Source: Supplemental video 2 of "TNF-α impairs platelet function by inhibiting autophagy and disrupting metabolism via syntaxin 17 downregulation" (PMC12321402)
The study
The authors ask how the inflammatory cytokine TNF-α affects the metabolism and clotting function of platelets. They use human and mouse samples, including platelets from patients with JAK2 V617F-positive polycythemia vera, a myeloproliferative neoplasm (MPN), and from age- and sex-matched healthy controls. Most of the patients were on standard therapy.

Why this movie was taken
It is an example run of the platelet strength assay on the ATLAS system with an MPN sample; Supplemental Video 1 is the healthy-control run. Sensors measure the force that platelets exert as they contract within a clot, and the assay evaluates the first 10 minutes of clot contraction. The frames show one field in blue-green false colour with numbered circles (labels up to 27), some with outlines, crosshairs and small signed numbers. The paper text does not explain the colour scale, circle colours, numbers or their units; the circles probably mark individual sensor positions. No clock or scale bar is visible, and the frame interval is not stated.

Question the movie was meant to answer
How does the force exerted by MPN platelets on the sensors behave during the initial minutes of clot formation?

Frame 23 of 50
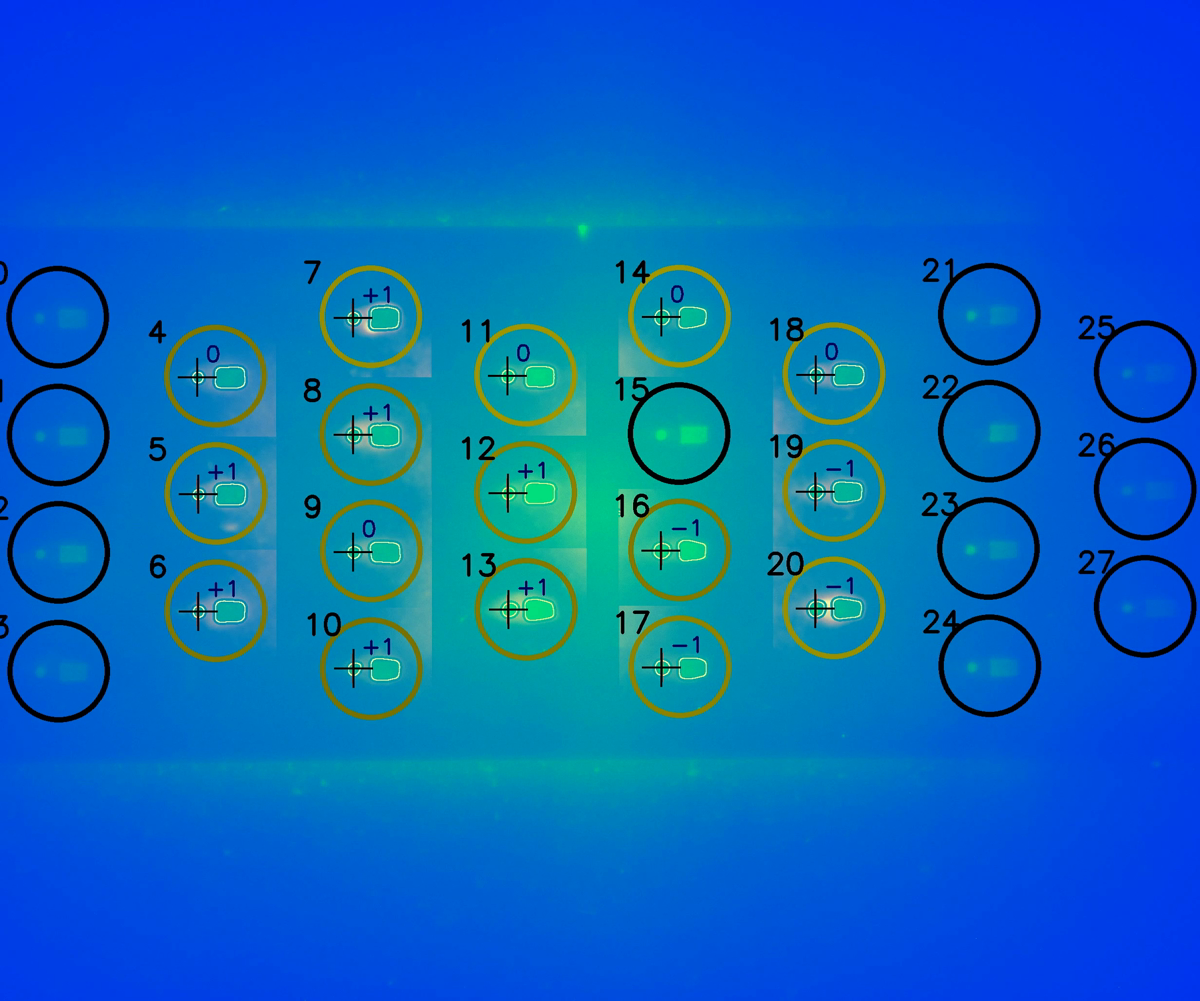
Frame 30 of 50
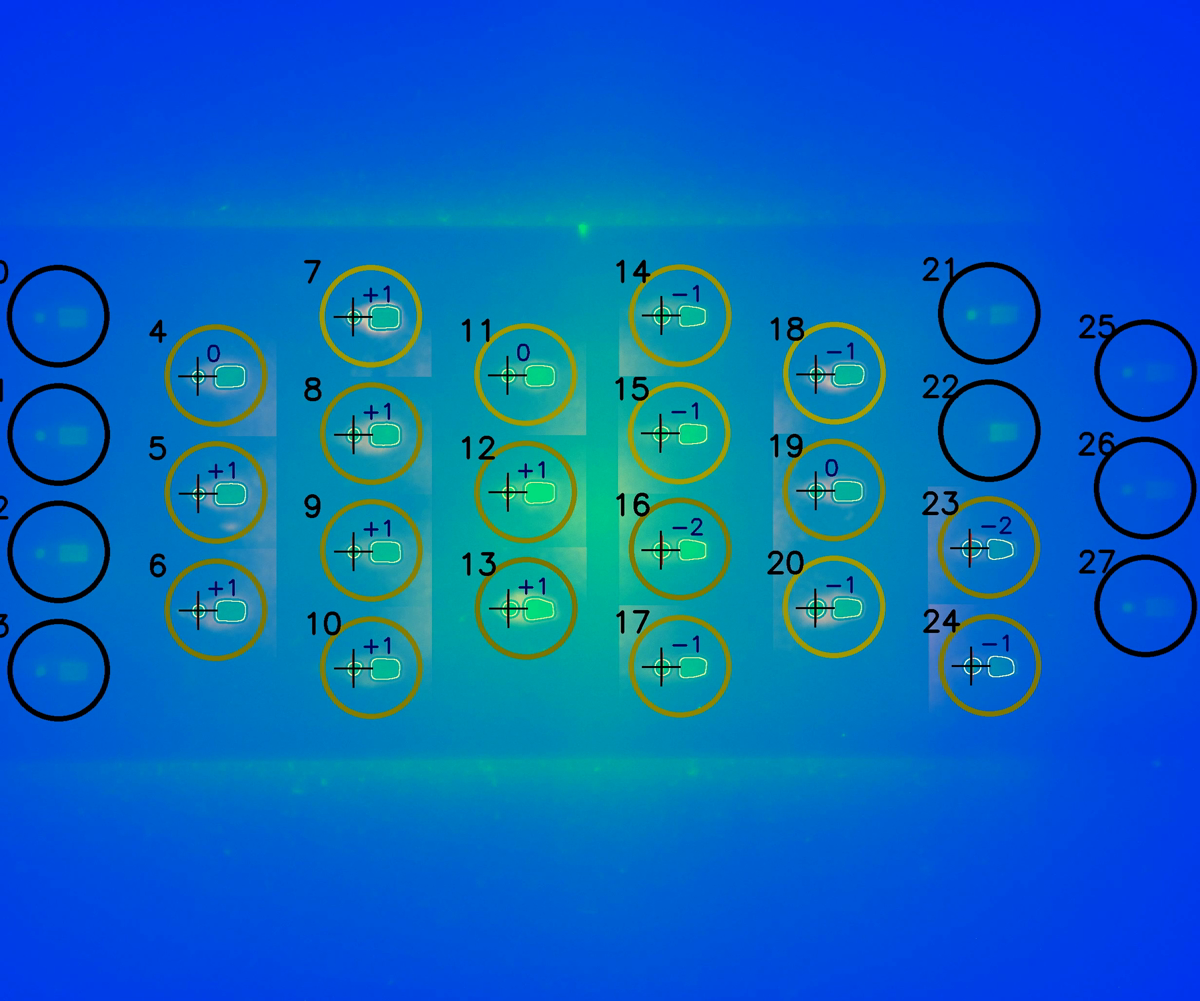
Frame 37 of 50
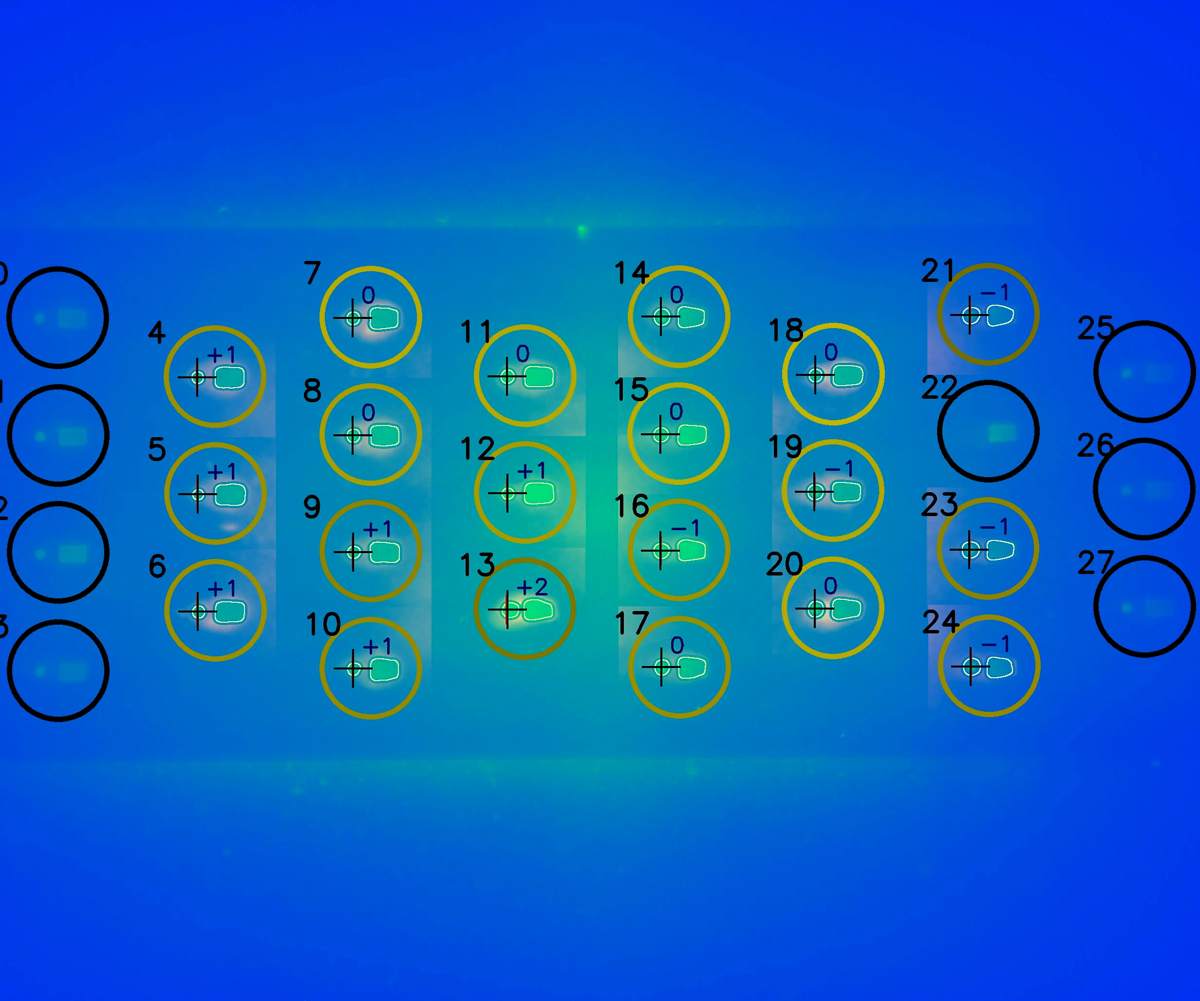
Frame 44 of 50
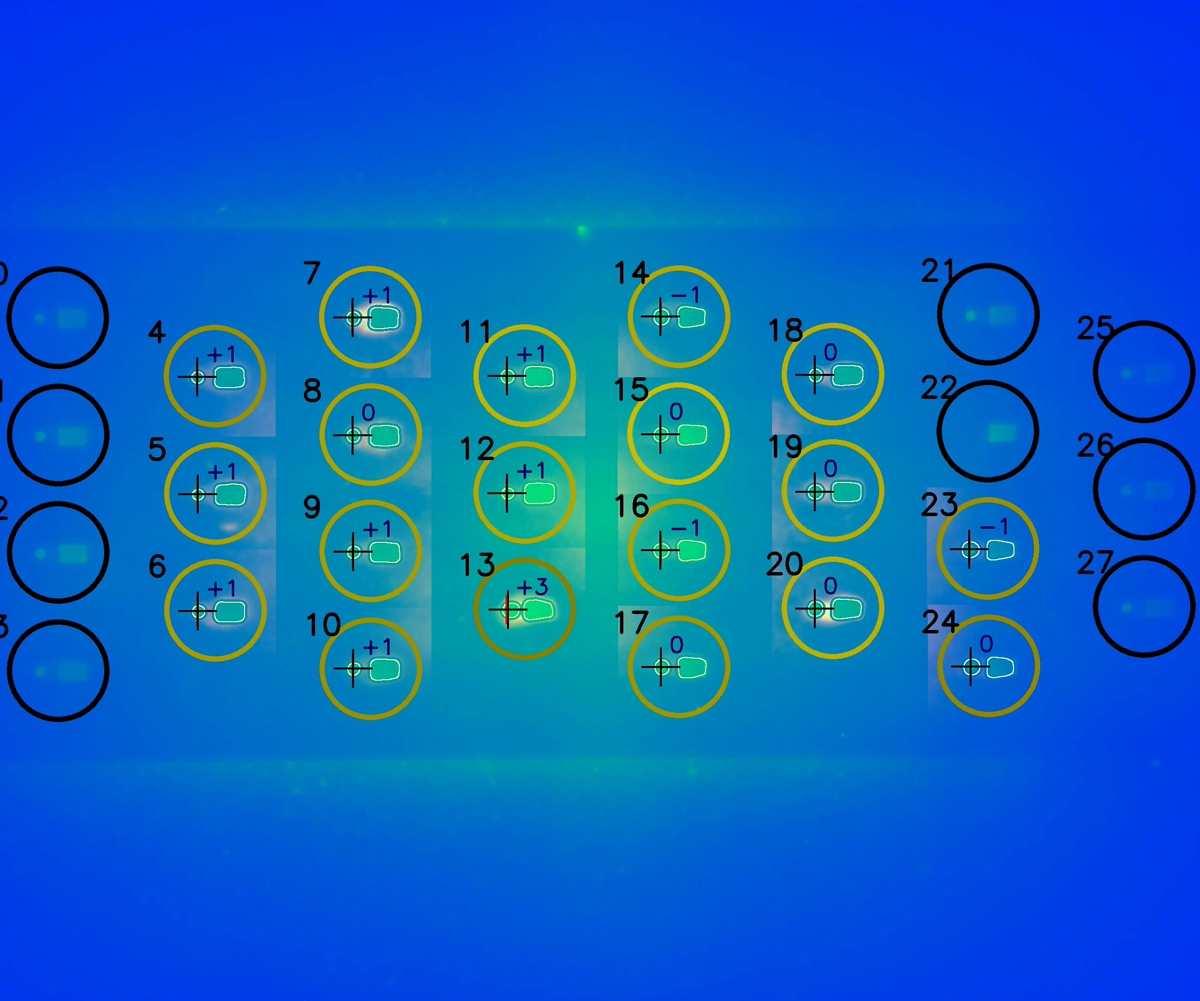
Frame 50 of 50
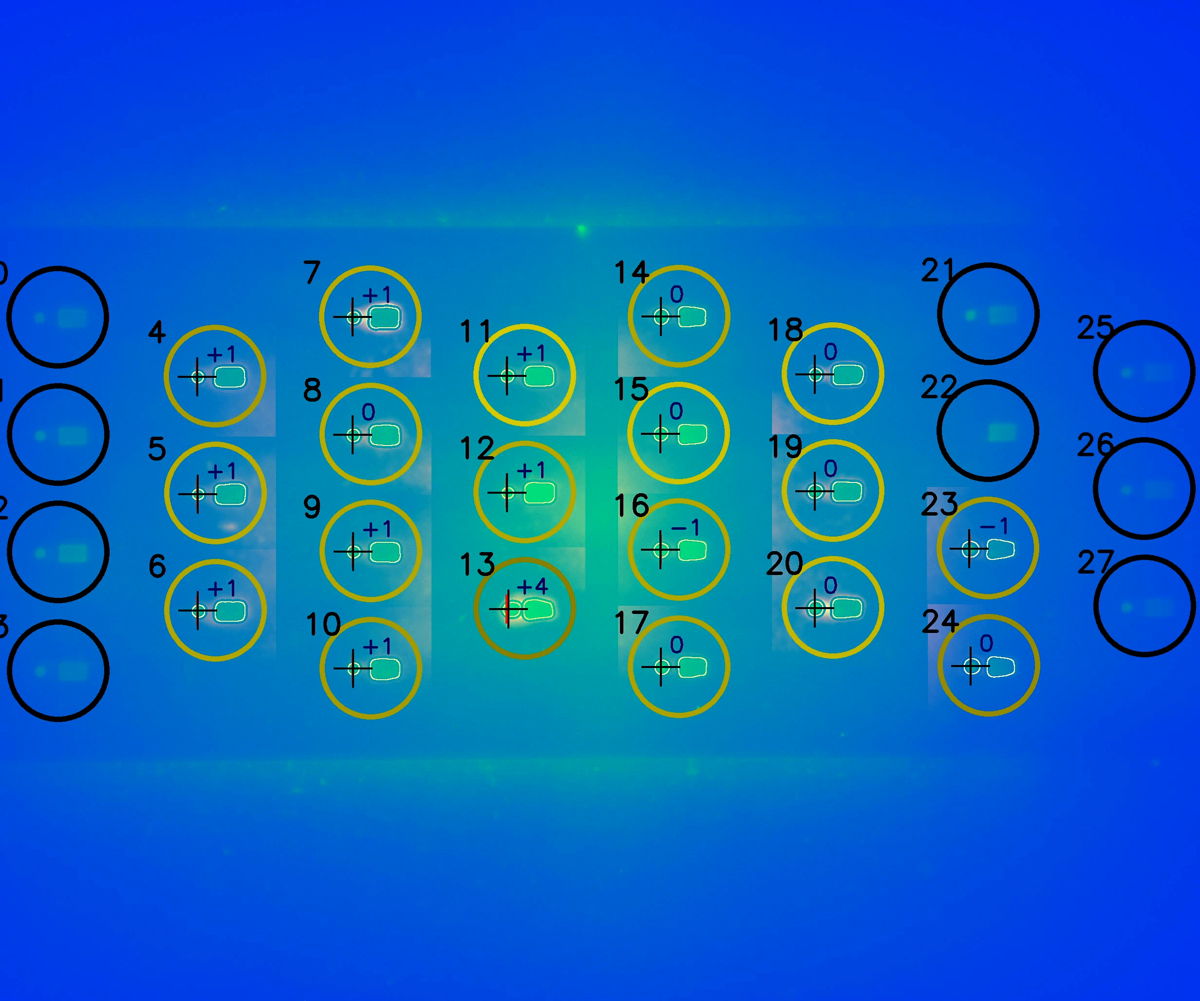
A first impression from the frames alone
One sensor pulls, in a hesitant sequence of steps, while similarly coated neighbours stay flat. Seen: sensor 13 touches +2 in frames 17-19 and 29, returns to +2 at 31, lapses to +1 at 34, holds +2 at 36-37 and +3 from 38, and reaches +4 in frame 50. Its post outline sits off the crosshair toward the block. Neighbours 12, 16 and 17 stay within about one unit of baseline. Inference: bridging may be a rare threshold event, with early links that slip before a stable bridge forms; weak MPN output could then reflect few bridged sites rather than uniformly weak platelets. Integer display values could make a smooth climb look stepped, and platelets covering the post could bias the tracker.

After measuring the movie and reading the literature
Lone pulling sensor is mostly reference-mark shift
In one run with platelets from a patient with a blood cancer, one of 19 force sensors appears to pull stepwise, but more than half of its rise comes from a sideways slip of the software's reference mark, and its post moves no more than the posts of two sensors that read about zero.

Two tests that would settle this cannot be run: tracking the post in raw images, and releasing the pull with a myosin inhibitor. What follows rests on the marks drawn in the movie.

In this assay platelets bind a stiff block, then a flexible post, and pull the post towards the block (PMC6416331). The first reader saw sensor 13 climb to +4 in an MPN run beside flat neighbours, and proposed rare, slipping bridges.

The digits were read correctly. Sensor 13 flickers between +1 and +2, holds +3 from frame 38 and shows +4 in frame 50. It is 1 of 19 tracked sensors at +2 or more at the end; in the healthy movie 18 of 20 are.

The displacement is another matter. The number follows the crosshair relative to the drawn circle (r = 0.92 and 0.98). Measured against field drift, sensor 13's post mark moved about 0.5 px towards the block while its circle moved 0.8 px away, whether drift is modelled as affine or quadratic. It is 1 of 19 MPN circles to slip by 0.4 px or more. Overlay-free landmarks confirm the drift: 22 of 22 moved 0.4 to 1.0 px, the circle about 1.5 px. Since the block is fixed to the chip, the slip is best read as reference error. Its cause is untested; distortion of the block outline by platelets is plausible but only partly borne out, because one outline edge moved as in neighbours.

The post's own shift is not special: 3 of 19 MPN sensors reach 0.5 px, two of them reading -1 and 0. Sensor 13's post is no further over in frames 38-49 than in frames 17-19; the settled +3 follows the circle's slip in frames 31-36. The hesitant steps look like one-pixel rounding. The outline lies off the crosshair because it widens on one side.

Several results go the other way. Sensor 13 has the strongest platelet signal beside its gap of 20 MPN sensors. Yet sensors 7 and 20 come next and read +1 and 0, and the strongest healthy pullers have weak gap signal. Circle slips also occur in 2 to 5 of 14 healthy sensors that mostly do pull, so a slip does not exclude a pull. Frame 50 adds one real step of the post mark. A modest pull at sensor 13 remains possible.

The paper reports lower group and peak force in MPN and shows no single-sensor data in the figures of this assay. These two movies agree with that contrast. They do not support a rare-bridge mechanism.

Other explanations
(1) Rare threshold bridging with slipping early links (first reader). For: sensor 13 ranks 1st of 20 MPN sensors for red (platelet-like) signal beside the post-block gap (141), and its outline widens most among its near neighbours. Against: the next two, sensors 7 (129) and 20 (105), read +1 and 0; in the healthy movie the top readers 11 and 12 have low gap signal (48, 43); post shift is not unique (3 of 19); the lapses are one-pixel flicker like that of other MPN sensors (0.34 units per frame). The needed test, myosin block or recoil, cannot be run. Probability 0.07.
(2) A genuine modest pull of about 1 unit at sensor 13, within ordinary sensor spread. For: +0.5 px post shift against a median of about +0.2 px; +0.90 px in f50. Against: sensors 23 and 24 match it; no net post gain from f17-19 to f49. May coexist with the reference shift; as the main cause 0.12.
(3) Platelet halo drags the post tracker. Outline centre moves about 3 px, crosshair about 0.5 px; widening does not predict the reading across sensors (r = 0.26 in 20 MPN, -0.05 in 13 healthy). As main cause 0.01.

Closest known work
PMC6416331 (Ting et al. 2019; passages opened): the block-and-post assay. Platelets clump on the block, connect to the post and deflect it; multiple aggregates per field are averaged; blebbistatin lowers force and leaves larger, less compact aggregates. Same: device, and bridging as the ordinary sequence. Differs: the passages read show no lone puller and no reference error. PMC12321402 (source; passages opened): low group force in MPN. PMC9992751 and PMC10877441: only abstract openings seen. Left as new: only a technical note that one sensor's reading in this movie is mostly reference shift.

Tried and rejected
Outline centre as post position: rejected, the outline widens with the halo. Block left outline as fixed reference: noisy because peaks mix. First landmark search picked mostly overlay labels and gave a median of -0.37 px, so it was discarded; the repeat outside the sensor rows gave 22 usable landmarks, but its search between sensors found only overlay at the left edge and none near sensor 13. Patch matching on the circles worked for sensors 12 and 13 but failed for 10, 11, 16 and 17 (correlation below 0.2). Ring colour as a force scale: not usable. Digit reading made some sign confusions in low-contrast sensors, corrected or dropped; sensor 13 was checked by eye. An earlier statement that the slip is about 5 SD holds only against MPN sensors; healthy sensors spread more. Positive control: post shift >= 0.5 px found in 13 of 14 healthy sensors (affine) or 11 of 14 (quadratic).

